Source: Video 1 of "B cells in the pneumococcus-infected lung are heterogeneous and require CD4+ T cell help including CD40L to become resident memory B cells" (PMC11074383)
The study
The authors infect the left lung of mice twice, one week apart, with self-limiting Streptococcus pneumoniae serotype 19F, let them recover, and study the B cells in the lung: their types, locations and the signals they need.

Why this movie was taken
To watch B cells live in the peripheral lung of a recovered mouse at day 35, without a new challenge. The mouse is CD19-Cre PZTD; TdTomato (magenta) marks CD19+ PD-L2+ cells, which the authors treat as resident memory B cells. The removed lung-heart block is ventilated and perfused inside a transparent 'crystal ribcage' and its surface is imaged by confocal microscopy. Cascade Blue dextran was given to mark vessels, but the frames shown have only magenta. Single panel; about 30 min of recording, played at 100x; no printed clock. Scale bar 30 µm.

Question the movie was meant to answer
Where are the labelled cells relative to the alveoli, and what, if anything, do they do over time in position and shape?

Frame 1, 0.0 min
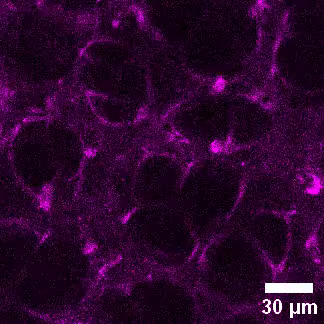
This is the gas-exchange tissue just under the pleura: air-filled alveoli separated by thin septa of epithelium, capillaries and a sparse matrix. After repeated pneumococcal exposure, the lung can keep memory B cells that do not depend on recirculation. On re-infection they can quickly become antibody-secreting cells, so where they sit and whether they patrol affects how soon they meet antigen. In this mouse, CD19-driven Cre restricts TdTomato to B-lineage cells expressing PD-L2. With no new challenge, the movie probes their resting behaviour.

The alveoli are open and inflated, their unlabelled airspaces roughly 30–50 µm across, with no obvious filling by cells or exudate, consistent with a recovered lung. The strongest TdTomato-channel signal comes from scattered compact bodies about 8–10 µm wide, a plausible size for lymphocytes. They lie in the septa and at corners where alveoli meet, singly rather than in a cluster. One beneath the central alveolus adjoins dimmer, branched signal, which could be a cell extension or just septum. A larger, irregular body at one edge of the field is harder to assign.

The faint signal outlining the walls is probably matrix autofluorescence, and autofluorescent macrophages could mimic some bright bodies. One frame cannot show whether any cell is moving.

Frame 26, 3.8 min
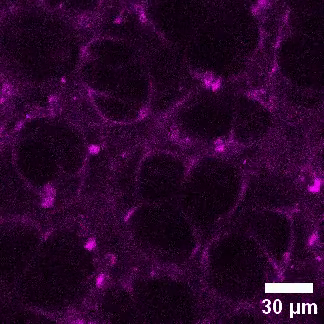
Some of the labelled cells are changing shape and shifting within the septa, while others stay anchored. The clearest case is the cell above the central alveolus. It is already leaving its place by 1.1 min, then broadens into two lobes, and by 3.8 min it lies about 6 µm farther along the wall, while the walls around it keep their spacing to within 0.5 µm. Actomyosin-driven crawling through narrow interstitium would produce this; a small focal change could mimic the two lobes but not the displacement.

In the wall beside the lower-left alveolus, a streak about 15–20 µm long separates from about 1.8 min. By 3.8 min it is a compact, brighter body at one end and a faint, curled patch still about 15 µm away. An elongated lymphocyte gathering its contents at one end could look like this, but its rear has not been drawn in, so two neighbouring cells remain possible. The large body at the field's edge loses part of its side arm.

Several neighbours move only with the slightly drifting alveoli, so drift alone does not explain these changes. The branched signal beside the lower central body keeps its form as that body narrows, so it is more likely septum than a cell extension.

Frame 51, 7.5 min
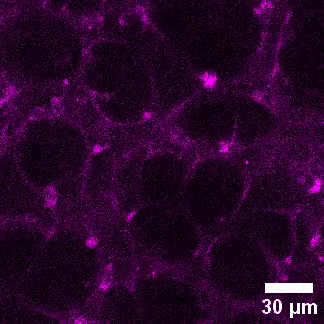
The cell above the central alveolus is finishing its crawl and settling at a new place on the wall. It covers another 3 µm or so in the same direction by about 5.7 min, pulling its two lobes into one compact, brighter body, and then holds still, roughly 9 µm from where it began. Extension followed by rounding up suits a lymphocyte that advances by actin-driven protrusion and then contracts its rear. The whole lung also jolts by about 3 µm between 4.5 and 5.0 min and largely recovers by 5.7 min; against the neighbouring walls, the cell does not retreat.

The cell on the upper rim of the lower-left alveolus creeps about 2 µm along its wall, still compact. Below it, the body left from the streak dims and lengthens while shifting about 3 µm along the wall, with the faint patch still about 13 µm away. The large body at the field's edge keeps its curved arm around an unlabelled space, perhaps a capillary, and the arm dims only slowly; a vacuolated macrophage would look similar. Most other cells move only with the tissue, consistent with local retention in a quiet lung.

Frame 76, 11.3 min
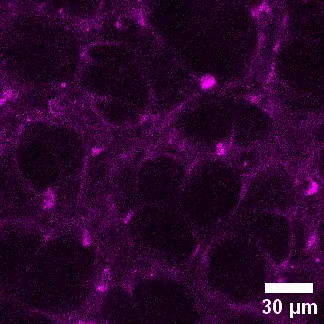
A lymphocyte-sized cell on the upper rim of the lower-left alveolus is now crawling slowly along the septum. Compact and about 7 µm across at 7.5 min, it elongates to roughly 10 µm: its front advances about 6 µm along the wall while its rear moves only about 1 µm, carrying its centre about 4 µm. The move is gradual, and it runs against the tissue drift that carries its neighbours. That fits actin-driven extension in the narrow space between epithelium and capillary. At about 1 µm/min it is well below the roughly 8 µm/min reported for naive B cells in lymph-node follicles (PMC9627044), so this is probably local exploration rather than directed migration. Resident memory B cells in resting lungs after influenza likewise move slowly, over short distances (PMC9044924).

The cell above the central alveolus stays compact and holds the place it reached, within about 1 µm, so its crawl has become a pause. The curved arm of the body at the field's edge does not strengthen; its identity is still uncertain. A small bright body in the septum to the left of the central alveolus fades by 11.3 min; it may have flattened or left the focal plane. Most other labelled cells simply ride with the tissue.

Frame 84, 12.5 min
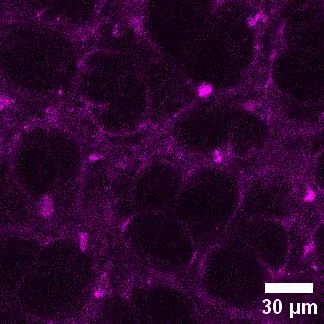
The cell on the upper rim of the lower-left alveolus is crawling faster while nearly all its neighbours are carried by the lung. Over 1.2 min the tissue slides about 5 µm, yet this cell moves about 3 µm along its wall in the opposite sense. It lengthens slightly, to about 11 µm, with its front advancing about 3 µm and its rear now following by about 2 µm. At nearly 3 µm/min it is well above its earlier pace, and movement of both ends suggests that the cell has begun to haul its body after the extension rather than only stretching.

The cells above and below the central alveolus keep their places against its walls, as expected of cells lodged in the septa. The lung is cut off from normal breathing, so slow settling under the ribcage or small pressure changes probably drive the slide.

The body at the field's edge is now compact, its curved arm only faint. This continues the arm's slow weakening, which could be retraction without travel or a slow change in focus.

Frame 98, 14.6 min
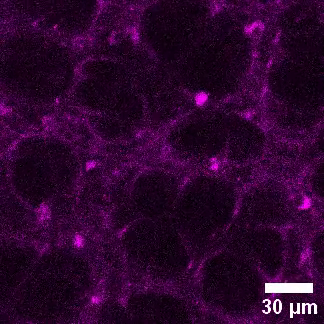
The cell on the upper rim of the lower-left alveolus completes its crawl by pulling up its rear. The tissue carries its neighbours about 5–6 µm, yet this cell moves about 5 µm relative to them, against the slide and away from the alveolar rim into the wall beyond. Most of this happens by about 13.9 min. Its front advances roughly 4 µm against the tissue while its rear closes up by about 7 µm, shortening the cell from about 11 to 8 µm as it brightens. This fits the contraction half of a crawling cycle, with myosin probably hauling in the rear after the slow extension seen earlier. Loss of focus at one end cannot easily explain both ends shifting.

It averages about 3 µm/min until 13.9 min, similar to the preceding minute, and then nearly stops, so the crawl is a single short bout rather than sustained migration. The cells above and below the central alveolus still ride with its walls, and the body at the field's edge stays compact without travelling.

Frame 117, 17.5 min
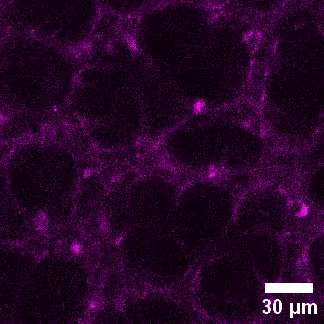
The crawling cell on the upper rim of the lower-left alveolus has paused. After its contraction it stays compact, about 7–8 µm across, and keeps its position to within about 1 µm of the cells above and below the central alveolus, while the whole tissue slides another 5 µm or so. Its earlier step therefore did not begin sustained migration. Stop-and-go movement suits a lymphocyte loosely held in the septum, perhaps by integrins or local survival signals, with no fresh antigen to direct it.

The tissue slide covers about two-thirds of its distance by 16.0 min and then slows, which favours passive settling of the lung. An irregular body in the wall near the upper edge rides along, but it changes form: its bent band becomes two lobes joined by an arch around a small unlabelled space, without travelling.

Cells, walls and even the airspaces all dim together in one step at 16.3 min, so that loss reflects the recording, not the cells' TdTomato. The thin septum crossing the central alveolus then fades separately by 17.5 min, which points to a changing focal plane that could also contribute to the new arch.

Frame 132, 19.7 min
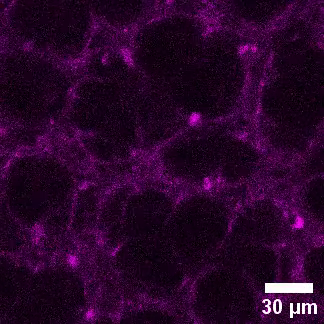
The labelled cells mostly stay lodged in their septa while the lung carries them about 8 µm in 2.2 min. The former crawler on the upper rim of the lower-left alveolus stays round and keeps within about 1 µm of cells several alveoli away, so its pause has lasted about 5 min. The slide covers only about 2 µm up to 18.5 min and then speeds up, covering another 6 µm by 19.7 min. That weakens my reading of a simple, slowing settling; changing airway or perfusion pressure could also drive it.

The cell below the central alveolus keeps its narrow, two-lobed form, about 5–6 µm across and 8 µm long. A fainter prong beside it varies in brightness and looks like a separate spot by 19.7 min. This could be a short-lived protrusion, a second cell or septum passing through focus, since thin walls between nearby alveoli also sharpen. Its main body does not travel.

The compact body at the field's edge also stays put, with no clear change in its faint arm. Anchoring would suit resident surveillance, but these frames cannot show what holds the cells.

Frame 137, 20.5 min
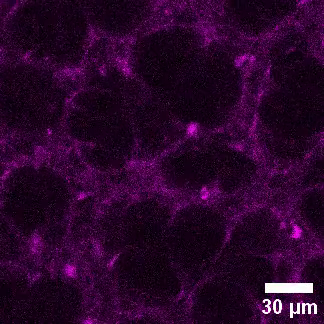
The labelled cells stay fixed in the septa while the lung slides past faster than before, about 6.5 µm in 0.8 min. Cells on several different alveoli share this displacement to within about 1 µm, including the former crawler beside the lower-left alveolus. It remains compact, so its pause now lasts about 6 min.

About two-thirds of the slide is over by 20.1 min, and then it slows. A quick shift followed by creep would suit elastic lung tissue responding to a small change in pressure or contact with the ribcage, but neither is visible here. It cannot be read as cell speed.

The cell below the central alveolus keeps its narrow main body, while the fainter signal beside it still flickers without a lasting extension. The body at the field's edge has not regained its curved arm; a small separate spot keeps its distance from it. Meanwhile one thin septum between lower alveoli becomes clearer and another fades, so focus is still changing and these shape differences are weak evidence of membrane activity.

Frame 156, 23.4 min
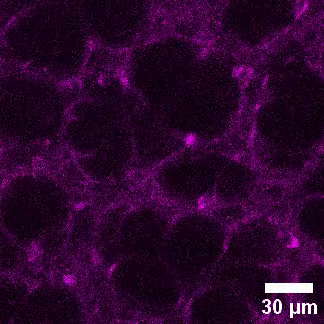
The labelled cells stay lodged in the septa as the lung carries them another 6–7 µm over 2.9 min. Cells in separate walls share this displacement to within about 1 µm, including the former crawler beside the lower-left alveolus. It remains compact, and its pause now lasts almost 9 min. The slide slows after 20.5 min but picks up again after about 22 min, so a single elastic shift followed by creep does not explain it; fluctuating pressure or ribcage contact is possible.

The dim signal beside the cell below the central alveolus sits at the base of a thin septum that sharpens across the airspace by 22.9–23.4 min. I therefore now favour septum entering focus over a protrusion or second cell.

The body at the field's edge regains a curved arm around 22.0–22.5 min, which weakens again by 23.4 min without net travel. Local membrane remodelling remains plausible, but focus drift could produce it, and a macrophage is not excluded.

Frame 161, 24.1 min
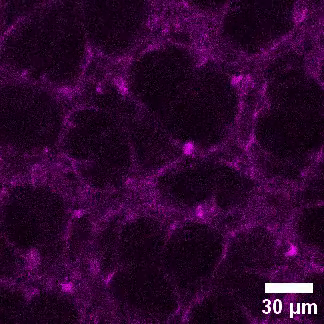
The labelled cells stay lodged in their septa while the lung carries them about 5 µm in 0.8 min, a renewed quick slide. Cells in widely separated walls, including the former crawler, share this displacement to within about 1 µm, so the crawler's pause now lasts about 9.5 min. Roughly two-thirds of the slide is over by 23.7 min, then it slows. This repeats the earlier surge-and-creep pattern and suits intermittent loading of elastic tissue, perhaps by pressure or ribcage contact. At about 7 µm/min, the slide is close to the roughly 8 µm/min reported for B cells in lymph-node follicles (PMC9627044), so uncorrected tracks would give a false picture of active migration.

No cell shows a lasting shape change. The bright cell to the lower right is the body first seen at the field's right edge, now carried inward by the slide; its slight changes of outline are too transient to call protrusions. The separate irregular body in the wall nearer the upper edge keeps its two lobes and arch without travelling. The septum beside the cell below the central alveolus persists at its base, and its upper part is too faint here to show whether focus has changed.

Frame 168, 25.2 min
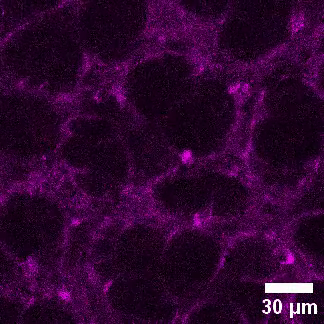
The labelled cells are still lodged in their septa, and the lung itself supplies nearly all the motion, carrying them about 5–6 µm in 1.1 min. Cells in widely separated walls share this displacement to within about 1 µm, including the former crawler. Its position relative to its neighbours has therefore held for over 10 min, as expected of a resident cell with no fresh antigen to draw it along. The slide is slow until about 24.7 min and then roughly doubles its speed, the mechanical stop-and-go already seen, though what loads the tissue remains unknown.

The bright cell to the lower right ends with a short prong curving around a small unlabelled gap. This could be a brief protrusion or a fold around a capillary, but it appears only in the last frame, so it needs to persist to count. The cell below the central alveolus and the thin septum beside it show no change beyond frame-to-frame noise, so focus seems fairly steady in that wall.

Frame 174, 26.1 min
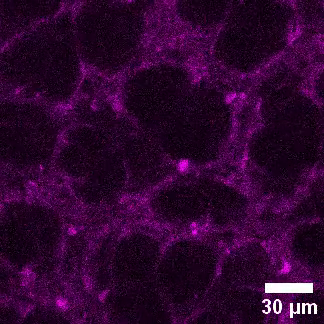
The labelled cells remain lodged in their septa while the lung carries them about 6 µm in 0.9 min. Cells in separate walls, including the former crawler, share this slide to within about 1 µm, so its pause now exceeds 11 min. The tissue moves fairly evenly this time, without the earlier surge and creep, so its loading is not always intermittent.

The cell below the central alveolus keeps the two-lobed outline it has shown for most of the recording. Its lobes, about 4–5 µm apart, look more separate in single frames at 25.3, 25.8 and 26.1 min, but signal still bridges them and frames between show a shallower notch. They are small for daughter lymphocytes, so division is unlikely; a folded or indented cell, or noise in a dim notch, is more plausible. The septum beside it does not fade, so there is no sign here that focus causes the notch.

The irregular body in the wall nearer the upper edge also keeps its two lobes and arch. The lower-right cell's prong is gone within about 10 s, so it was not a lasting protrusion.

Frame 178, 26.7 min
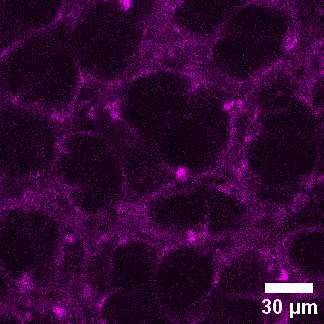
The labelled cells remain lodged in their septa, carried about 5 µm by the lung in 0.6 min, at about 8 µm/min one of the quickest stretches of the slide. The motion is jerky, with about 2 µm of it in the last 10 s. Cells in well-separated walls keep their spacing to within about 1 µm. The former crawler also stays in register and as bright as before, so its pause is about 12 min long. The same slide brings another bright, probably labelled body into view at the field's edge, so its arrival is not evidence of migration.

The notch in the cell below the central alveolus becomes shallower again within 10–20 s, leaving a single, irregular body. So brief a change rules out completed division and makes true constriction less likely; single-frame noise is the simpler explanation, since the septum beside it changes little. The irregular body in the upper wall keeps its two lobes and arch, without travelling. At rest, these cells look retained rather than patrolling, though what anchors them cannot be seen.

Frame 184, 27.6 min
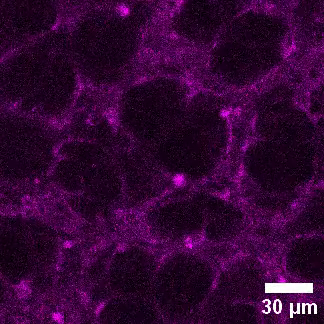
The labelled cells remain lodged in their septa, and the lung again supplies the visible travel, about 4–5 µm in 0.9 min. About two-thirds of this slide is over by 26.8 min, and the tissue then creeps, so the surge-and-creep pattern returns. That suits elastic tissue taking up a brief load and then relaxing slowly, although the load itself stays unseen. Cells in separate walls keep their spacing to within about 1 µm, so none shows independent crawling.

The compact cell above the central alveolus stays round and bright at its wall junction. The body that just entered at the field's edge now shows as a compact, roughly 6–7 µm profile between alveoli, moving with its neighbours, which makes a lodged lymphocyte plausible. In the irregular body in the upper wall, the smaller lobe begins to dim while the larger keeps its brightness.

The cell below the central alveolus changes outline slightly from frame to frame, while the thin septum beside it stays about equally clear. These flickers are within the noise and are not evidence of membrane activity.

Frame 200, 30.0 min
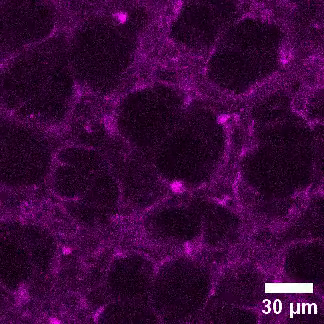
The labelled cells end the recording as they have spent most of it, lodged in septa and wall junctions. The lung is almost still until about 29.2 min, moving only 1–2 µm, and then slides another 3 µm or so by 30.0 min. The bright cell above the central alveolus stays round and fixed at its junction throughout. The former crawler also holds its place among its neighbours to within about 1 µm, extending its pause to about 15 min.

The irregular body in the upper wall becomes more lopsided as its smaller lobe dims, without travelling. The cell below the central alveolus and the septum beside it stay about equally bright, so neither remodelling nor a focus change is evident there. The alveolar walls have brightened while the main cells have not, so this rise is in the tissue signal rather than in cellular TdTomato.

Over 30 min without fresh antigen, these presumed resident memory B cells are mostly sessile, but two crawled short distances along their walls, at different times, before settling. That resembles resting lung memory B cells after influenza, which migrate slowly and probe nearby alveoli (PMC9044924). Local retention, perhaps through adhesion and survival cues, would fit, but the movie cannot show either, nor rule out slower patrolling.

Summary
Presumed resident memory B cells (TdTomato, CD19-Cre/PD-L2) sit singly in the septa and wall junctions between open, air-filled alveoli, where they could meet returning pneumococci early. Two cells clearly moved, measured against the walls around them. The cell above the central alveolus broadened into two lobes, crawled about 9 µm along the wall by 5.7 min, rounded up and stayed there to 30.0 min. The cell on the upper rim of the lower-left alveolus crept slowly at first, stretched its front forward from 7.5 to 11.3 min, sped up to about 3 µm/min, and then pulled in its rear, ending about 15 µm from its start by about 14 min. It then kept its place among its neighbours to within about 1–2 µm. Others, such as the cell below the central alveolus, shifted by no more than a few µm. The lung itself slid only about 6 µm by 12.5 min, then about 60 µm more, carrying all cells with it. Most late shape changes were brief flickers within the image noise.

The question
Partly answered. The location is fairly clear: bright, lymphocyte-sized bodies lie along septa and at junctions, outside the airspace lumens, in all frames shown. Behaviour is mixed: most cells are sessile, while two crawl about 9–15 µm along walls, one in the first 6 min and the other mainly from 7.5 to 14 min, and then stop. Elongation followed by rounding of the lower-left crawler, from 11.3 to 14.6 min, is the best evidence of active shape change. In resting lungs after influenza, resident memory B cells also migrate slowly and probe nearby alveoli (PMC9044924). Without visible vessel labelling, cells inside capillaries cannot be distinguished from cells in the interstitium. One optical plane, whose focus changes at times, also leaves small shape changes uncertain, and macrophage autofluorescence could mimic some bodies.

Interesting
1. The two mobile cells stopped about 8 min apart, and no new crawl is evident after 15 min. Staggered stops favour normal stop-and-go surveillance, but declining motility from cooling, light exposure or ex vivo conditions is not excluded. The arrests are fairly certain, their cause is not. Longer, drift-corrected 3D recordings at varied light doses, with a viability and temperature check, would separate these.

2. The crawlers followed alveolar walls rather than crossing airspaces. They may use interstitial matrix, or crawl inside capillaries; confidence in either is low. Imaging the dextran alongside TdTomato, with intravascular anti-CD45 labelling, would locate them. Integrin blockade would test adhesion.

3. Two irregular bodies behaved differently. The one first seen at the right edge gradually lost a curved arm over about the first 15 min, with only weak later fluctuations. The one near the upper edge changed from a bent band to two lobes joined by an arch at about 16–17 min, then kept that form until one lobe dimmed late. They could be B cells folded around capillaries, vacuolated macrophages, or bodies tilting through focus; confidence is low. Z-stacks with macrophage and B-cell markers, plus Cre-negative controls, would decide.

